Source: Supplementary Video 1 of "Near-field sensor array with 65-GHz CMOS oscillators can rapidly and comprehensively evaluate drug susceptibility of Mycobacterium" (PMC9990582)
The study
The authors culture Mycobacterium bovis BCG, a slow-growing model for the tuberculosis bacterium, on a 65-GHz near-field sensor array that senses water within about 15 µm of its surface, and test it with anti-tuberculosis drugs.

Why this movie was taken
The sensor reads only a thin layer, so the authors tried sealing the small culture drop with an inert liquid meant to limit convection. Here 5000 CFU of BCG in 5 µl of MGIT medium, in a glass dish (no sensor), is covered with oxygen-saturated fluorocarbon. No drug is stated for this culture. A second movie shows an unsealed culture for comparison. Single panel, grey-scale transmitted light, no fluorescent marker, 20× objective, 37 °C. Images were taken every 10 min for 168 h; this file has 101 frames, so it probably does not hold every image (about 1.7 h per frame if evenly spaced, not stated). Field about 353 × 256 µm; scale bar 10 µm, bottom right. No clock is printed.

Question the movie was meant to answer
How do the bacteria grow and where are they over the week under this seal?

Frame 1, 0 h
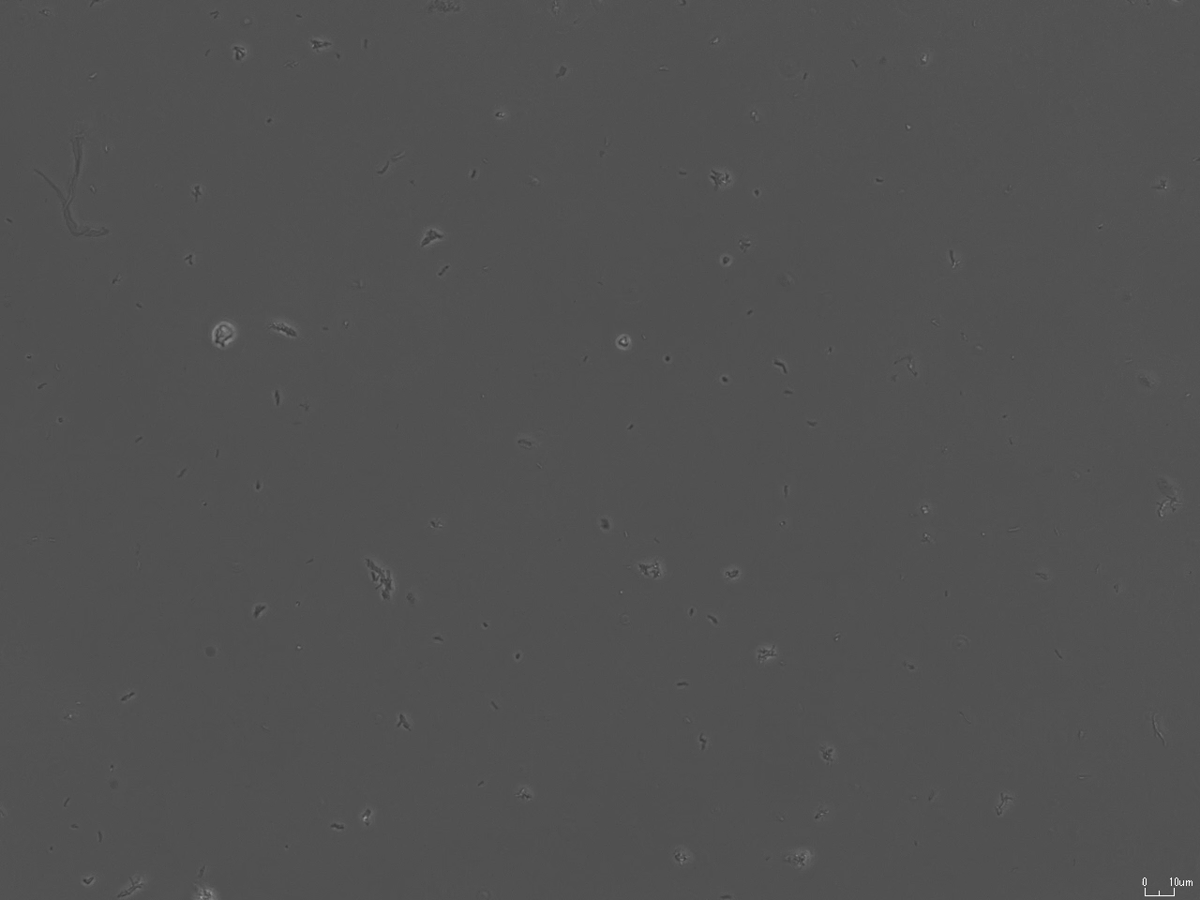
The culture is a thinly seeded population of *Mycobacterium bovis* BCG, present as single short rods and small clumps a few to about 15 µm long, scattered with wide stretches of open medium between them. BCG has no flagella, so settling, fluid flow and its own growth must decide where it lies. Many rods and clumps share one focal plane, so they probably lie near the glass; whether any are attached to it cannot be told from one frame. The fainter, blurred ones probably lie slightly above or below.

Mycobacteria elongate at their poles, and their waxy, mycolic-acid-rich envelope makes daughter cells stick together. The larger aggregates, in which individual rods can still be made out, were probably carried over from the starter culture, since BCG needs 18-24 h to double (PMC12065818). A week therefore allows perhaps seven to nine doublings, less any lag.

BCG needs oxygen to respire. The fluorocarbon seal can supply dissolved oxygen while limiting evaporation and, as intended, convection. The movie will test whether the cells grow under it, and whether their offspring stay as fixed microcolonies near the surface, where a 15-µm sensor could detect them, or drift away. One still frame cannot show growth or viability. The few round, bright-rimmed bodies could be droplets or compact clumps.

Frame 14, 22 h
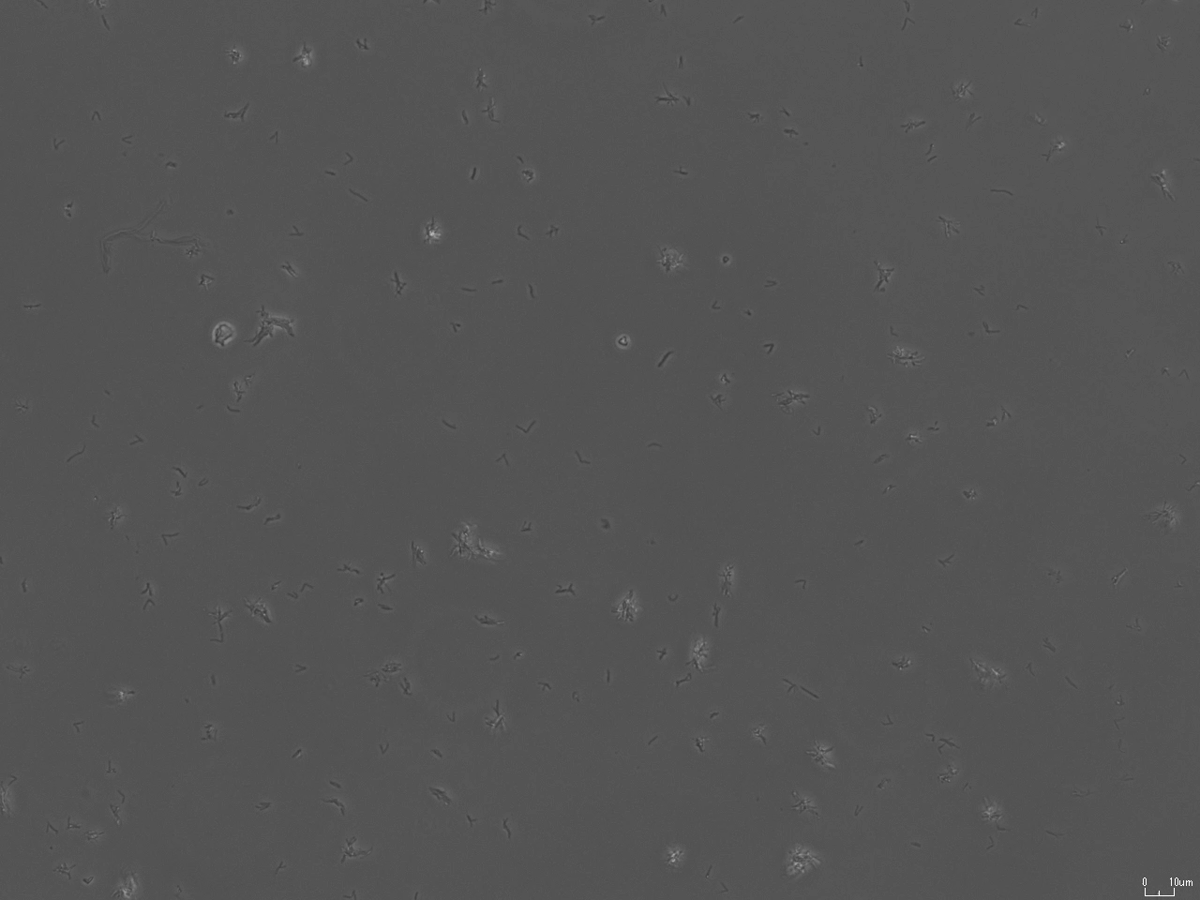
The bacteria settle onto the glass and begin to grow, so this culture evidently has enough oxygen and nutrients. At first the population is unsettled: about 1.6 times as many cells and clumps lie in view by 3 h, far too soon for division, and during the first 7 h only about four in ten are found within 3 µm of their place 1.7 h earlier. Cells were probably still sinking, drifting and rolling, although changing focus adds to the turnover. From 17 h, when focus sharpens, about nine in ten hold their places, which suggests that most have come to rest and that flow near the glass is weak.

Individual rods are longer than at the start, and clumps bristle with protruding rods, although the sharper focus exaggerates this. Between 20 and 22 h one straight rod bends into a V without leaving its spot. This fits snapping division, known from other mycobacteria, in which daughters separate abruptly but stay joined at a hinge (PMC4999543); many other Vs suggest the same.

The largest clump turns and shifts repeatedly, so it is only loosely held. The two brightest round bodies have neither moved nor grown, which favours droplets or debris.

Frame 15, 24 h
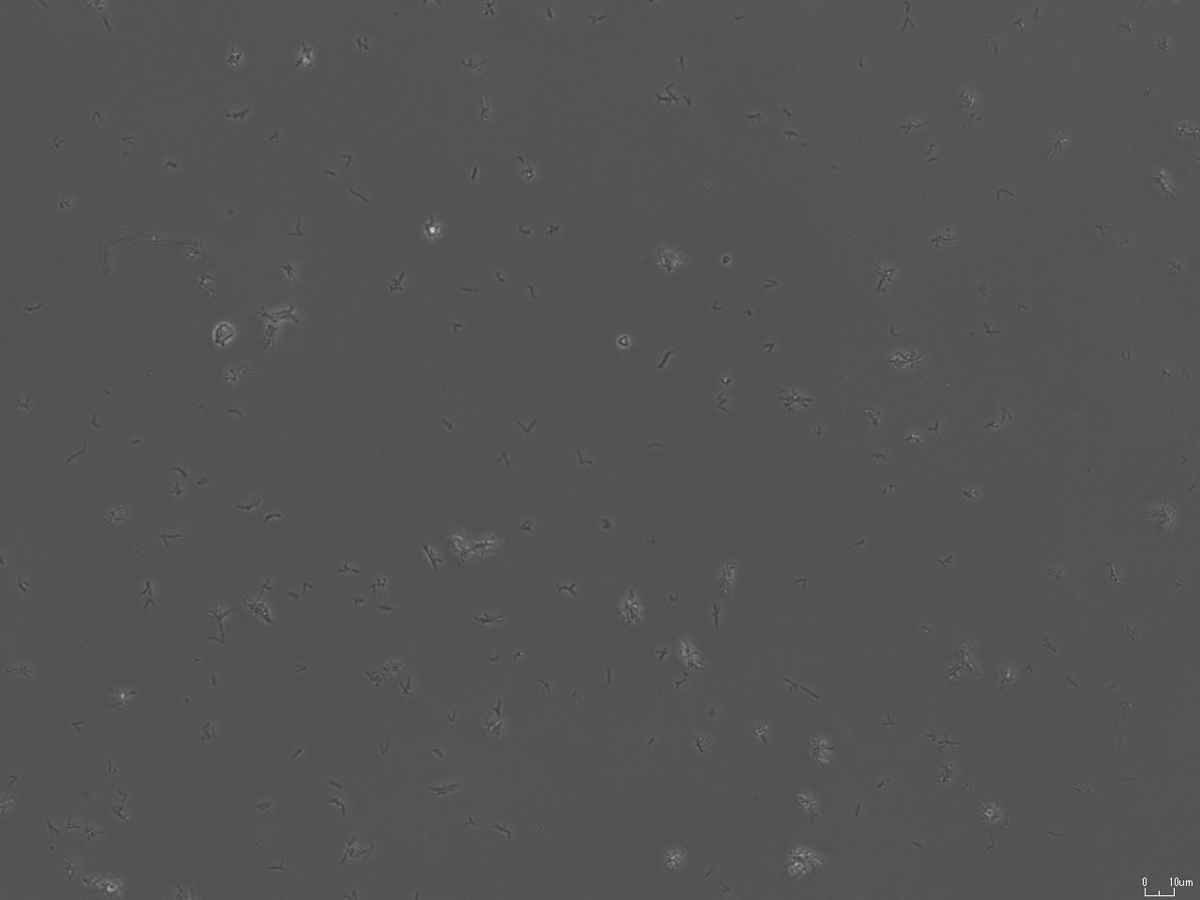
The population mostly holds position while some of its cell groups rearrange. In the central area nearly every rod and clump at 22 h can be found again at 24 h, usually within a micrometre or two, with no obvious newcomers, so arrival from above has probably slowed here. Two hours is under a tenth of BCG's usual doubling time, and growth is accordingly hard to see.

Several groups change shape where they sit. A rod near the upper centre turns and looks more bent, possibly another snapping division, and the small clump beside it reorients its arms. The largest central clump changes its outline, while the bundle beside it swings and shifts about 3 µm toward it. Single rods and V-shaped pairs around them barely move, which argues against a general current. More likely, growth and snapping push on cells joined by flexible, waxy contacts, although small local flows or thermal jostling could also turn a loosely attached clump.

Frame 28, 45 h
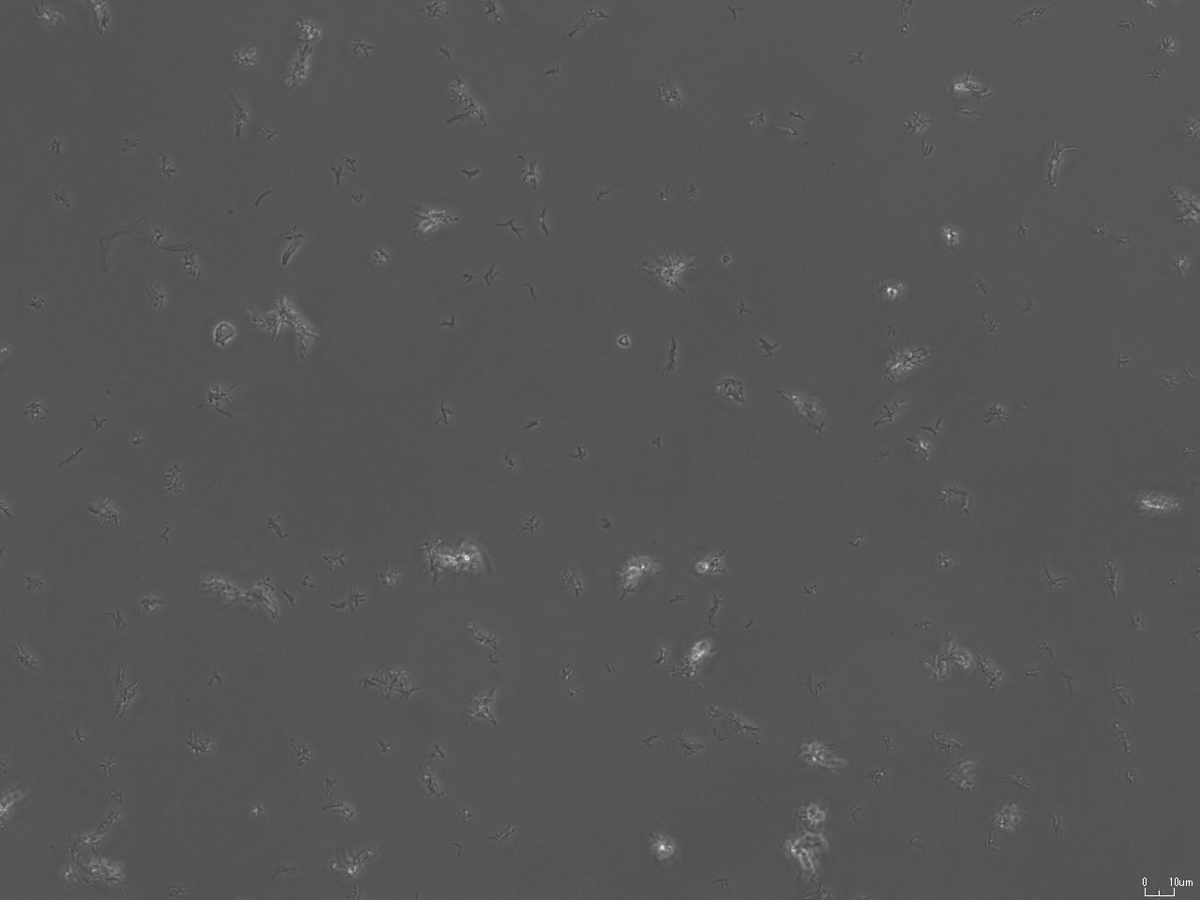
The bacteria are growing into microcolonies where they lie, so most offspring stay near the glass. Across the field the ground they cover increases about 1.7-fold, close to what one doubling in these 21 h would give if some cells lie over others. The large clump beside the round body widens from about 12 to 20 µm and sends out new arms, and star-shaped clumps thicken. A single rod near the centre lengthens from roughly 6 to 9 µm, swings round after 40 h and has a jagged outline by 45 h, probably from several snapping divisions.

Clumps also merge: the bundle beside the central clump joins it by 42 h, probably through growth and pivoting, then held by waxy contacts. Some clumps become compact and bright, whereas one bright clump opens into a flat, spiky group by 34 h. Colonies may therefore tip or thicken out of plane, which could carry some cells upward.

Small V-shaped groups pivot but keep their places, and the open medium between them stays empty, supporting weak flow and little new arrival here. The two round bodies still do not grow.

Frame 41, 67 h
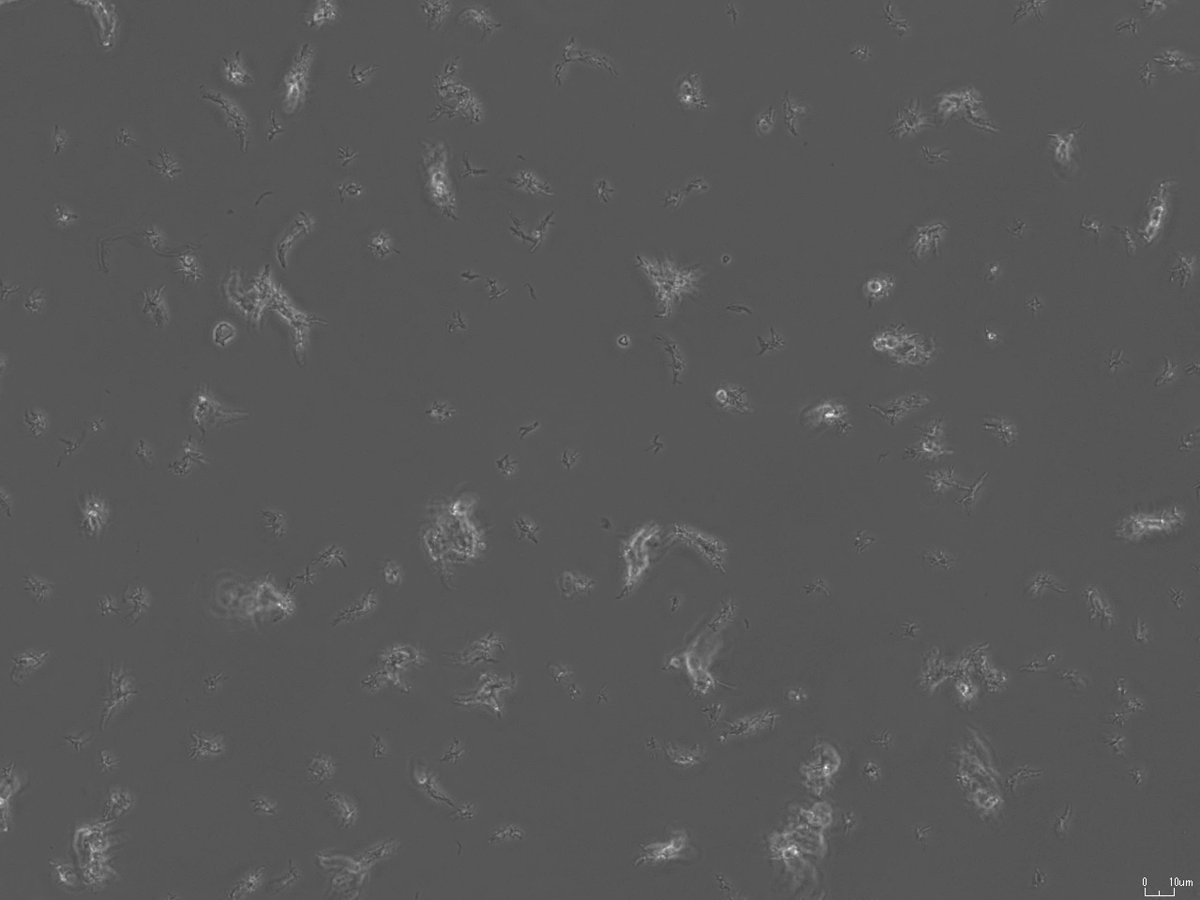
The microcolonies keep growing where they lie, covering about 1.7 times more ground over these 22 h, and the larger ones thicken into dense masses. The largest central clump reshapes from a broad patch into a rounded mass by 52 h, then expands to about 19 by 28 µm. Many V-shaped pairs become small rosettes, probably by repeated snapping division. A few short rods barely change and may be slow or dormant.

Some changes are too fast for growth. A compact clump below the central pair opens into a long band by 52 h, probably an upright bundle tipping flat, and another clump shifts about 10 µm by 49 h while nearby pairs stay put. Between 57 and 59 h the right member of the pair also opens from a compact, bright-ringed form into a flat band and meets its neighbour end to end. The joined band then folds into an arch between 64 and 65 h, apparently hinging where the two met, while the long band below loses focus except at its tip. This suggests loosely anchored colonies that topple, pivot and partly lift rather than a general current.

Several colonies are now curved bands, possibly early cords of cells adhering side by side, as BCG forms in other liquid cultures (PMC7851154). Hazy edges on the largest suggest cells rising out of focus, but the height cannot be measured here.

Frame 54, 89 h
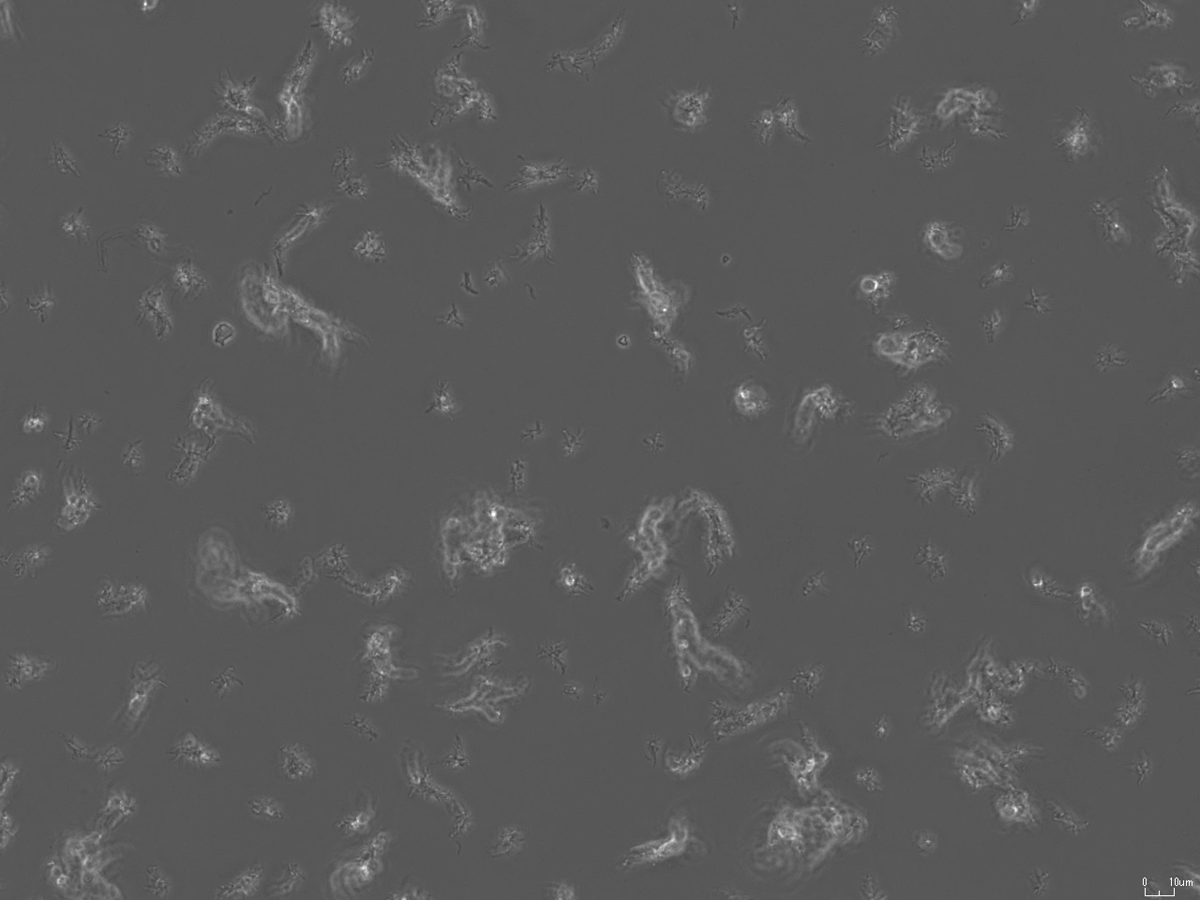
The microcolonies are growing into longer, cord-like bands that bend, fold and join, which strengthens the earlier cord reading. The ground they cover rises about 1.6-fold in 22 h, with no clear slowing yet. The arch becomes continuous across its top by about 71 h, and its limbs then lengthen and draw closer until one is kinked by 89 h. Cells elongating while stuck side by side would probably buckle a band in this way, although tilting could also change its outline.

The large central mass widens from about 19 to 28 µm. Nearby colonies also merge, as when the fan-shaped clump above the arch touches the small band beneath it. Most small rosettes thicken in place, but a few lone rods scarcely lengthen, so growth remains uneven.

Colonies still reorient abruptly. The long band beneath the arch swings into a new direction by 69 h and leaves its tip behind as a separate clump, so these joins can also break. One compact clump shows a tail by 74 h. Another opens into a curved band by 77 h, then has a hazy lobe by about 84 h, suggesting that one end lifted off the focal plane. The population thus stays local, but some cells probably rise away from the glass.

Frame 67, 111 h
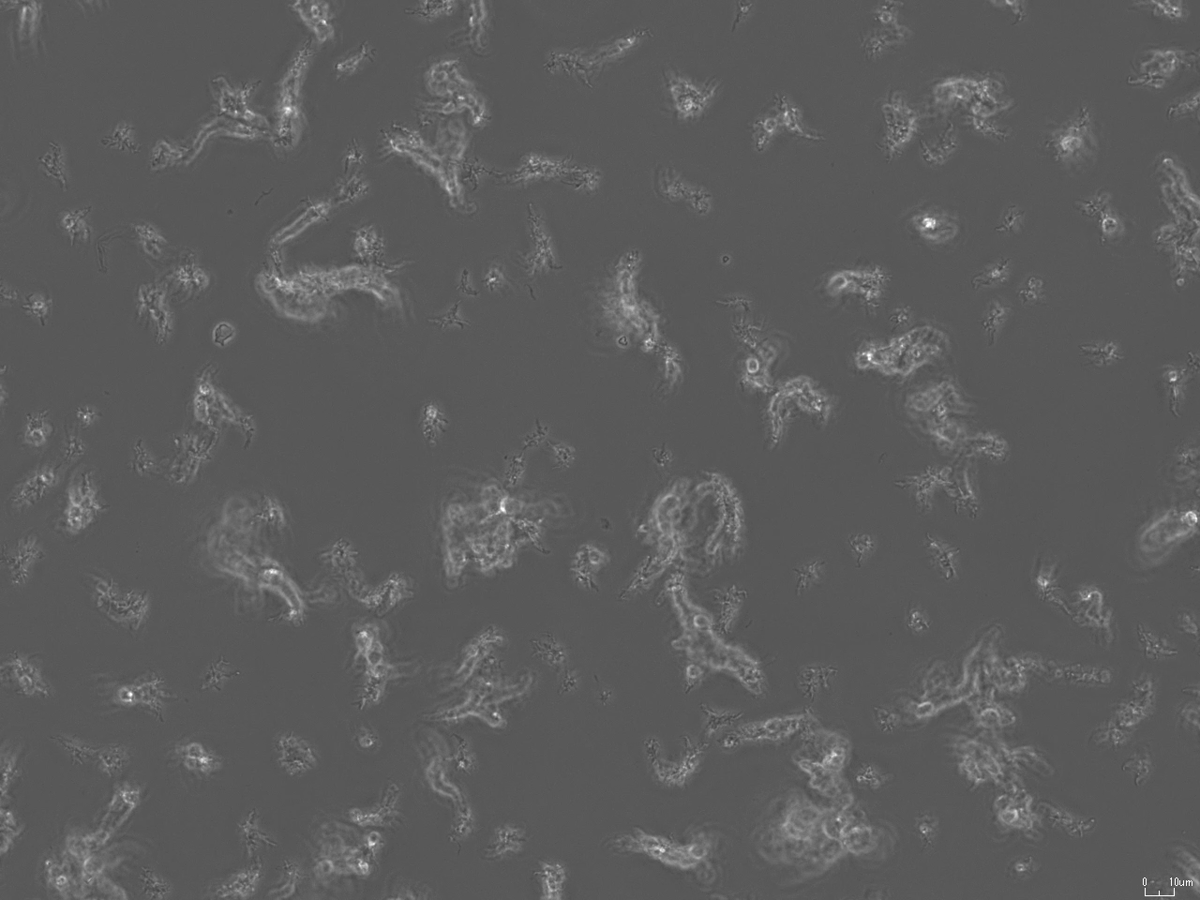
The colonies keep growing in place and joining, while sudden rearrangement becomes rarer, especially after about 104 h. The arch's limbs thicken and close into an almost complete oval, and the forked band below it straightens and reaches its base. The ground they cover rises about 1.35-fold over 22 h, less than in the interval before. The largest central mass spreads only modestly, mostly through hazy fringes, and a broad colony near the bottom edge becomes a hazy dome. New cells may be stacking out of focus, so the smaller spread does not prove that division has slowed.

Before 104 h abrupt movements continue. One compact clump opens into a short band from 92 h, a curved colony near it contracts to a bright knot by 104 h, and another clump shifts about 8 µm between 101 and 104 h to join a rosette. Tipping flat, tipping upright and rolling would explain these better than growth. The large looped band on the left swings nearly level by 101 h.

Neighbouring rosettes and lone rods hold position, so weak anchoring remains likelier than a general current. At least one short rod still barely lengthens.

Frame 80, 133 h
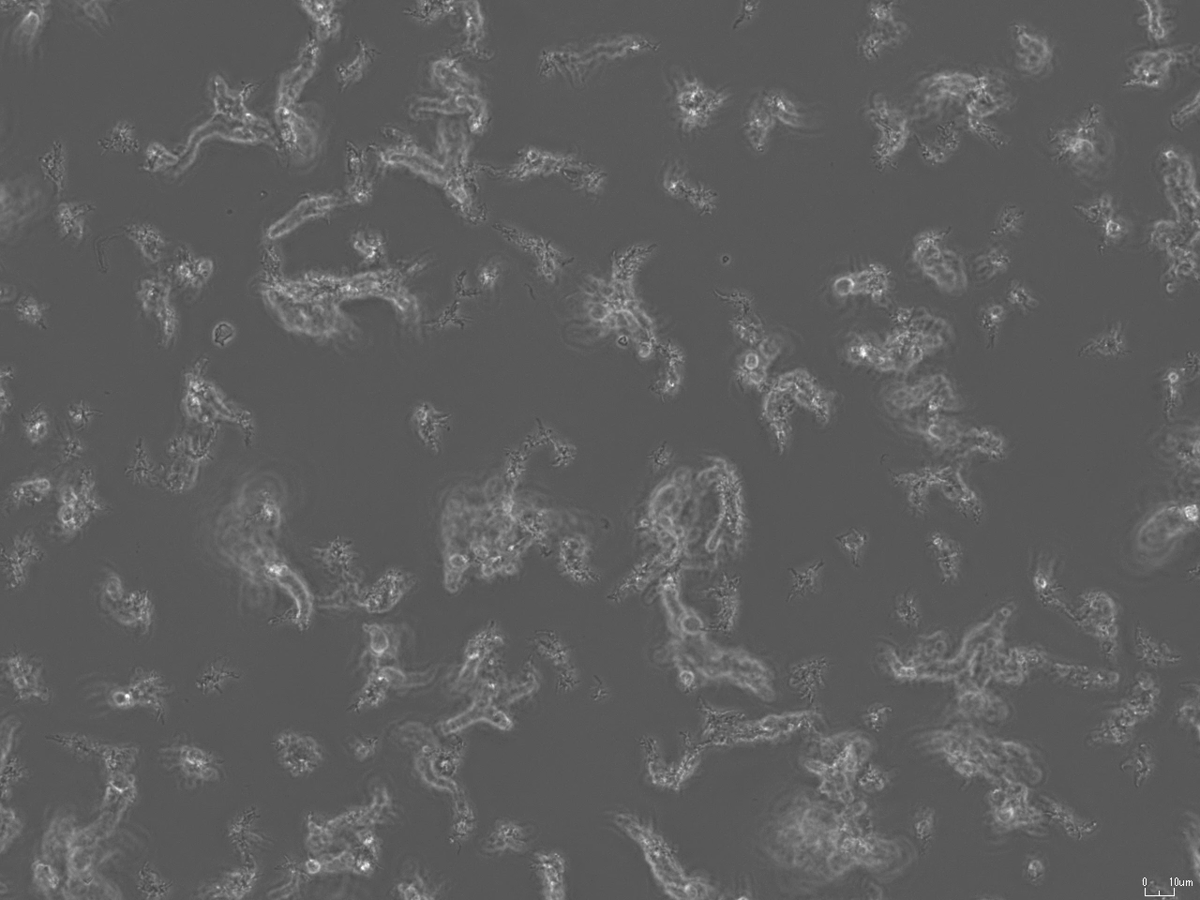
The bacteria are still growing, and neighbouring microcolonies are increasingly linking into a patchy network. The central mass extends sideways until it meets a rosette that had stood apart, while two small colonies above it join into an arch connected to its upper edge. Two colonies below the hazy mass on the right fuse by 121 h, probably as growing cords meet and their waxy surfaces stick.

Movement out of plane goes both ways. A hazy colony resolves into branching strands by 126 h, probably settling or flattening, whereas the fork below the oval blurs after 129 h, suggesting that it lifts. The bright compact clump holds its form through 129 h, then opens and shifts about 10 µm by 133 h, which is too abrupt for growth and fits toppling. A hazy patch at the left edge may be a raised or drifting colony. Most small rosettes keep their places, so the population remains largely local but increasingly three-dimensional.

